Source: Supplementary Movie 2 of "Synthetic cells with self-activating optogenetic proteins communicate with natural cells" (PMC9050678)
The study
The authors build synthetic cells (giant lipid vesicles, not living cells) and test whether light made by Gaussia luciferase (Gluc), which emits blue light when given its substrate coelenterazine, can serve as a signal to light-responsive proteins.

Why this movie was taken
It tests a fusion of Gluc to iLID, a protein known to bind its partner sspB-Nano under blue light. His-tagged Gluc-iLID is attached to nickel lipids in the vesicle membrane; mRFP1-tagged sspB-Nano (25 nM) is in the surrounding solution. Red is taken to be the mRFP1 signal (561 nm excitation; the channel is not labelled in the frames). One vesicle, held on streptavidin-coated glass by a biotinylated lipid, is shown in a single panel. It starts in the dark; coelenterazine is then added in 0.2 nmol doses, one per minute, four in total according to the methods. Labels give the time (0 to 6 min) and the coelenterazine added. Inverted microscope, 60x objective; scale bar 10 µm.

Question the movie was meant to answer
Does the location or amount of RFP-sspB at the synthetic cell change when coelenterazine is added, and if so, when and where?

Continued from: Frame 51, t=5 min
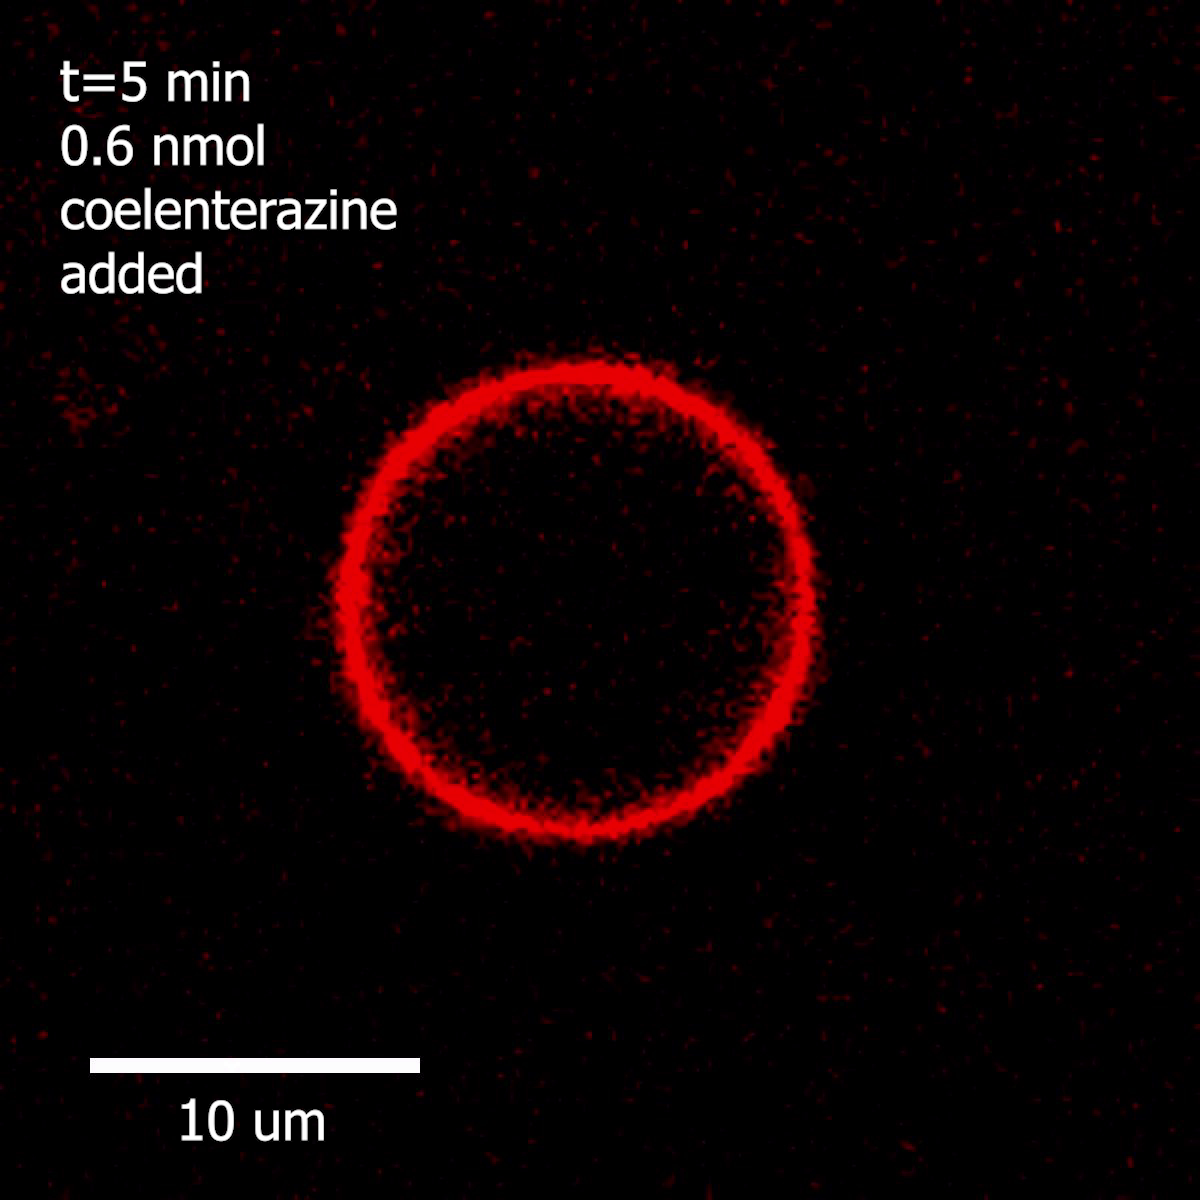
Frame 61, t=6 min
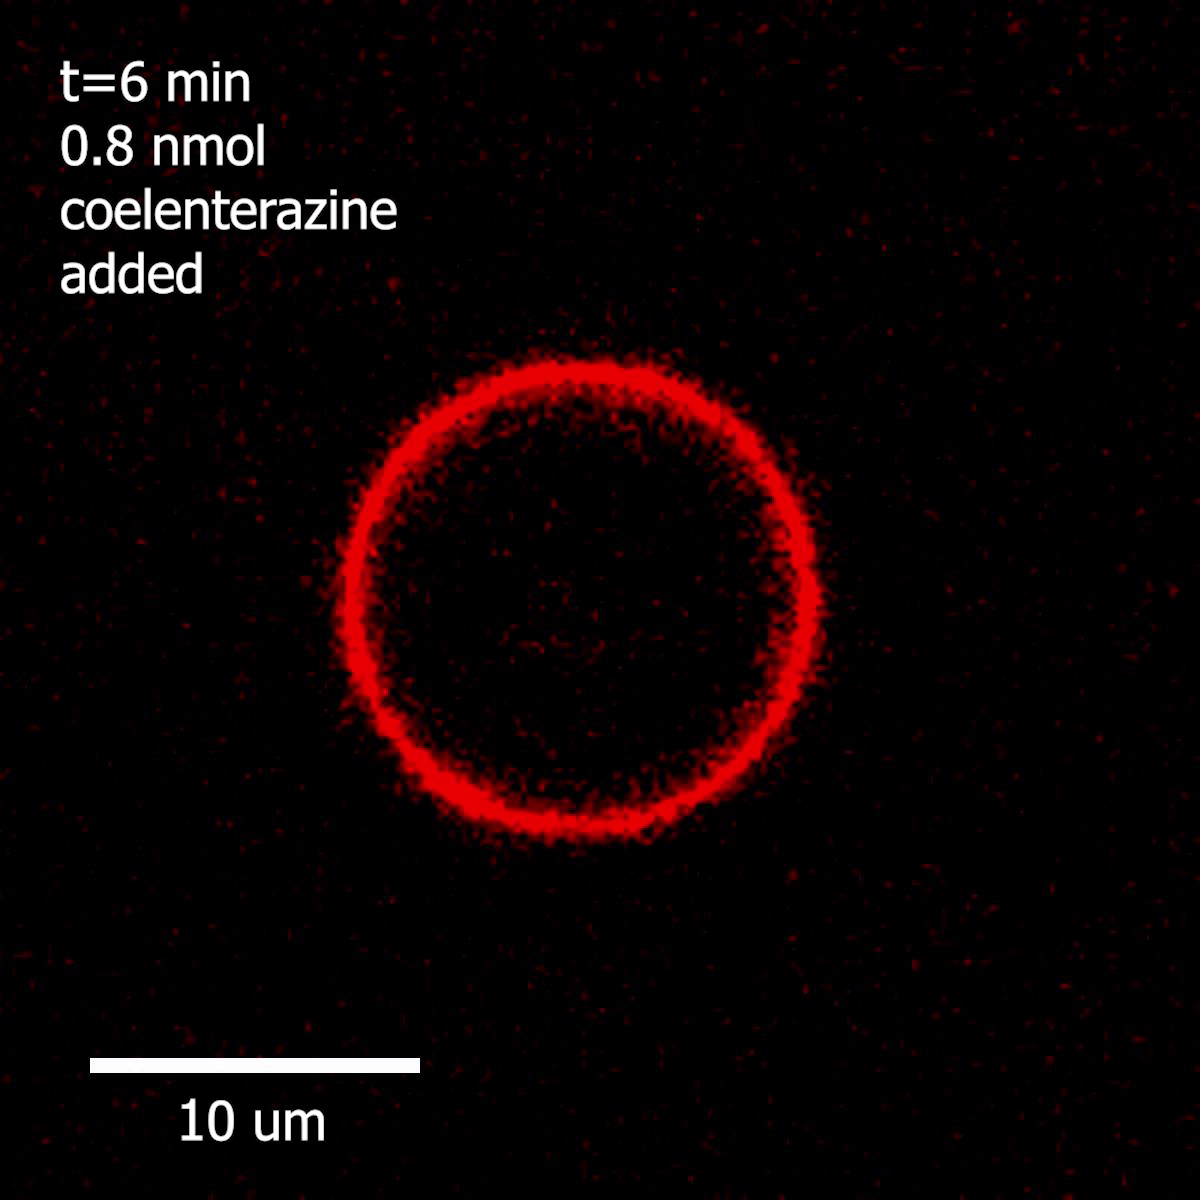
The membrane holds its recruited sspB through the fourth dose (0.8 nmol in total) without a visible further gain: the mRFP1 ring is as bright and wide as a minute ago. The steep phase therefore fell between 3 and 5 min. Although the ring's crest is saturated on the display, its unsaturated outer edge doubled over the previous minute and now matches the 5 min level to within a few per cent, so a large hidden rise is unlikely. Capture and release may now be near balance, perhaps because the available iLID is mostly lit, Gluc is losing activity, or free sspB is running low. The faint signal in the surrounding solution is about a fifth lower than in the dark, a weak hint of depletion, since it lies close to detector noise and dilution or bleaching could also lower it.

The absence of a visible fall allows that Gluc is still re-exciting iLID against dark relaxation, but does not require it: sspB left a membrane only over tens of minutes in other synthetic cells [PMC11935020], and rebinding on a crowded membrane could slow the loss. The central lumen shows only a few faint specks, probably out-of-focus light from the bright membrane, and the vesicle stays intact. Overall, sspB accumulates around the whole membrane after substrate is added; the movie does not test whether it leaves once the light fades.

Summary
The synthetic cell turns a chemical input into protein recruitment through purified parts alone. Gluc should oxidise coelenterazine and excite its fused iLID, which then exposes a peptide that binds sspB-Nano; the nickel lipids confine this capture to the membrane. Only the mRFP1-sspB is visible here, so the luminescence and the iLID switch are inferred; the paper's companion movie does show such vesicles glowing after coelenterazine.

From 0 to 2 min in the dark, the membrane carried a faint ring of sspB, steady to within about a tenth. It gained nothing visible by 3 min, after 0.2 nmol coelenterazine. Between 3 and 4 min (0.4 nmol in total), the membrane recruited sspB around its whole circumference, about four- to fivefold on the display. By 5 min (0.6 nmol) the ring's unsaturated edges had about doubled again. At 6 min (0.8 nmol), the membrane held its load without visible further gain, and those edges had not risen. The central lumen stayed near noise and the vesicle kept its size, so the protein gathered at the membrane without visible damage to it.

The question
Yes: sspB at the synthetic cell increases after coelenterazine is added, around the whole membrane and not in the central lumen. The steady frames at 0, 1 and 2 min set the baseline, 3 min shows no clear gain, 4 and 5 min show the rise, and 6 min shows it held. The movie answers clearly whether, where and, to within a minute, when. It answers only partly how much, roughly tenfold by 5 min, because the ring's crest saturates the display and the dark ring lies near its floor. It also answers only partly why, because this single vesicle has no control lacking active Gluc or light-responsive iLID. Dose and time rise together, so dose dependence is unresolved, as is reversal.

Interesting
First, the membrane holds sspB before any substrate. This could be weak dark-state iLID binding, non-specific adsorption or stray-light activation. Dark binding is favoured by other vesicles, which showed it only when they carried iLID [PMC11935020], but it is not proven here. Vesicles without Gluc-iLID, or with a dark-locked mutant, imaged under strict darkness would separate these.

Second, the membrane responds only after the first-dose frame. This could reflect slow mixing, Gluc's steep response to coelenterazine (Hill slope 2.9 in other work [PMC3387026]), or activation too weak to outpace dark relaxation. The lag is fairly sure in this vesicle; a threshold is a guess. A single 0.2 nmol dose followed for several minutes, with luminescence recorded, would test it.

Third, sspB levels off from 5 to 6 min. The unsaturated edge of the ring stops rising too, so display saturation is unlikely to be the whole cause, though one final frame cannot establish a lasting plateau. Site saturation, fading Gluc activity or depleted free sspB could explain it; the surrounding signal falls by about a fifth, a weak hint of depletion. Raw intensities over a longer time, more sspB at the plateau, or a saturating external blue pulse would distinguish them.

